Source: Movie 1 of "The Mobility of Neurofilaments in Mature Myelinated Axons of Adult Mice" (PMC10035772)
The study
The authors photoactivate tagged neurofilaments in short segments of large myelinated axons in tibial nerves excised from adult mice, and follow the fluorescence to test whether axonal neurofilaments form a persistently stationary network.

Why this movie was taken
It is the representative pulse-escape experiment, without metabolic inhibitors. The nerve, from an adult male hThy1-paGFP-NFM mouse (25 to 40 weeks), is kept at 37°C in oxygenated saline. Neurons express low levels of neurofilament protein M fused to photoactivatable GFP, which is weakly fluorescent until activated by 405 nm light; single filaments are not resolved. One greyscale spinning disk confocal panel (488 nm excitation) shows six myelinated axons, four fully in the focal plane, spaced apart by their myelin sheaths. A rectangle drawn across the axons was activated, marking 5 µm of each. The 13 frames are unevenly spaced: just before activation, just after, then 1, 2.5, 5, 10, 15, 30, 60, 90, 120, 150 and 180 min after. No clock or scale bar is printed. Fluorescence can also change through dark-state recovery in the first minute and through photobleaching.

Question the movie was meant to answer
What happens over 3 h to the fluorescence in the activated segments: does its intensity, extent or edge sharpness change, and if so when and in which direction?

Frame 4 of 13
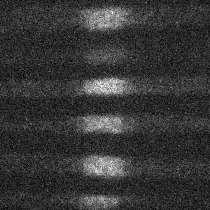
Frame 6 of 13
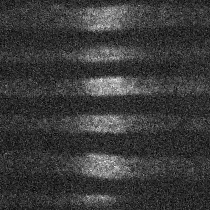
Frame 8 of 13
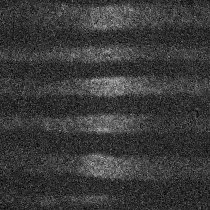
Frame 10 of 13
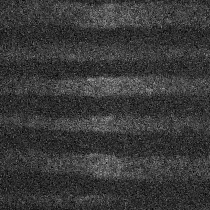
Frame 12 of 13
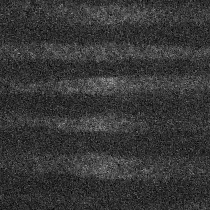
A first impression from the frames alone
Signal loss follows elapsed time better than number of exposures, so bleaching alone explains it poorly. The notes find summed signal nearly unchanged from 1 to 10 min although three more images were taken (2.5, 5, 10 min). It then falls to about a third by 180 min with only six images after 15 min. If exposure settings were constant (inference), bleaching per image should not speed up in this way. Better candidates are filaments leaving the roughly 29 µm field, defocus, NFM turnover or proteolysis in the excised nerve, or gradual acidification dimming GFP. If exit dominates, many filaments moved more than about 12 µm net, and the visible widening understates mobility.

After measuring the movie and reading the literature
Fading nerve-fibre glow is not mainly bleaching
In four of four measured nerve fibres from one mouse nerve, the total labelled glow holds roughly steady for 10 to 15 minutes and then falls by three hours to between about 0.2 and 0.65 of its start depending on fibre and background handling, much more than the 13% the authors measured for bleaching; labelled filaments leaving the picture is the likeliest cause but was not seen directly.

What cannot be tested here comes first: these files have no z-stack, no wider field, no pH or total-NFM control and no second untreated movie, so the cause of the late loss is inferred.

The observation holds. In 4 of 4 in-focus axons of one nerve, signal summed over about 28 µm stays near its 1 min level to 10 min (1.02) and averages 0.91 at 15, 0.71 at 30 and 0.30 at 180 min. Elapsed time describes the fall better than exposure number in 4 of 4 axons under four background treatments, also without frame 12, which looks like a focus lapse. Because late images are evenly spaced, this rests on the contrast between early plateau and late fall. The size is uncertain: tissue between axons brightens, and the bleach-corrected remainder at 180 min is 0.22-0.42 with that rise subtracted but 0.54-0.66 without it. Without it the mean total is still about 1 at 60 min.

Bleaching alone is excluded on any of these treatments. The authors measured 13% over 11 exposures at the same settings and corrected for it, and all four axons lose more. With transport blocked, three axons of Movie 2 keep 0.89-1.09 at 30 min, against 0.63-0.77 in the four untreated axons. One blocked axon falls to 0.71 in its central window as it shifts, and that movie ends at 30 min.

Exit from the field is the likeliest main cause, about 70%. The centre dims before the total does, and the paper's six-state model with rare reversals leaves 0.34 in view at 180 min, equal to the subtracted measurement. That agreement is fragile. I guessed the reversal rate; with frequent reversals the model leaves 0.60, and the subtracted data would then need 31-55% extra dimming in all four axons. The model also predicts 0.59 in the centre at 30 min where these axons show 0.45-0.47, and too little total at 60-90 min. Late dimming or disassembly therefore stays open at about 15%; the authors and a reviewer discuss it and judge disassembly unlikely.

The source paper already reports the bleaching calibration and the blocked control, and Boyer 2022 describes filaments leaving flanking windows. What remains new is only the summed-signal curve for four axons. All ten figures were opened; none plots it. The finding is sound, mostly already accounted for, and of low interest.

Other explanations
1. Bleaching alone: about 3%. For: some bleaching is measured (13%). Against: 4 of 4 axons, calibration, Movie 2.
2. Dimming or disassembly after 30 min (proteolysis, acid quenching) as a substantial part: about 15%. For: the 5 µm / 15 µm signal ratio is nearly constant from 30 min (0.57, 0.55, 0.49, 0.50, 0.56, 0.48; computed), and frequent-reversal transport needs 31-55% dimming under gap subtraction. Against: the rare-reversal model also gives a near-constant ratio and needs none; the blocked control argues against it, but only to 30 min. Untested after that.
3. Defocus or drift as a substantial part: 10-15%. For: frame 12; opposite changes in axons 2 and 6; axon 1 moves 3-4 px. Against: transverse edges of axons 1, 3, 4, 5 do not blur steadily and all four fall together. No z-stack, so not excluded.
4. Background handling: changes the 180 min value from 0.22-0.42 to 0.54-0.66, but a loss beyond 13% survives in 4 of 4. Real as a size error, not as a cause of the fall.
These may add together.

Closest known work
PMC10035772 (source, opened) is nearest: it calibrates bleaching at 13%, shows the blocked control and raises late disassembly. It measures only the activated window. Left as new: the summed-signal curve of 4 axons in one nerve and a rough check that its own model could produce it.
PMC9410771 (Boyer 2022, passages opened): in the same nerve type, says filaments pass through and out of flanking windows, that the camera field limits window size and that short windows underestimate velocity. Same reasoning as 'exit understates mobility'; differs in using the first 4 min.
PMC4125025 (opened): extracts stop-and-go rates from pulse-escape decay; no total-signal budget.
PMC5829495, PMC3448626: seen in search results only, on neurofilament turnover.

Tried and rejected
Four background schemes: ranking of time over exposure holds, size and onset do not. Dropping frame 12: ranking holds. Saturation and grey scale: no problem. Nested windows to separate exit from dimming: no discrimination. Transport model plus a dimming term: the dimming needed runs from negative to 55% depending on reversal rate and background, so it cannot be estimated. Transverse width and edges: no steady blur. Point-filament model: fits totals under one pairing of choices, not the centre decay of this nerve.

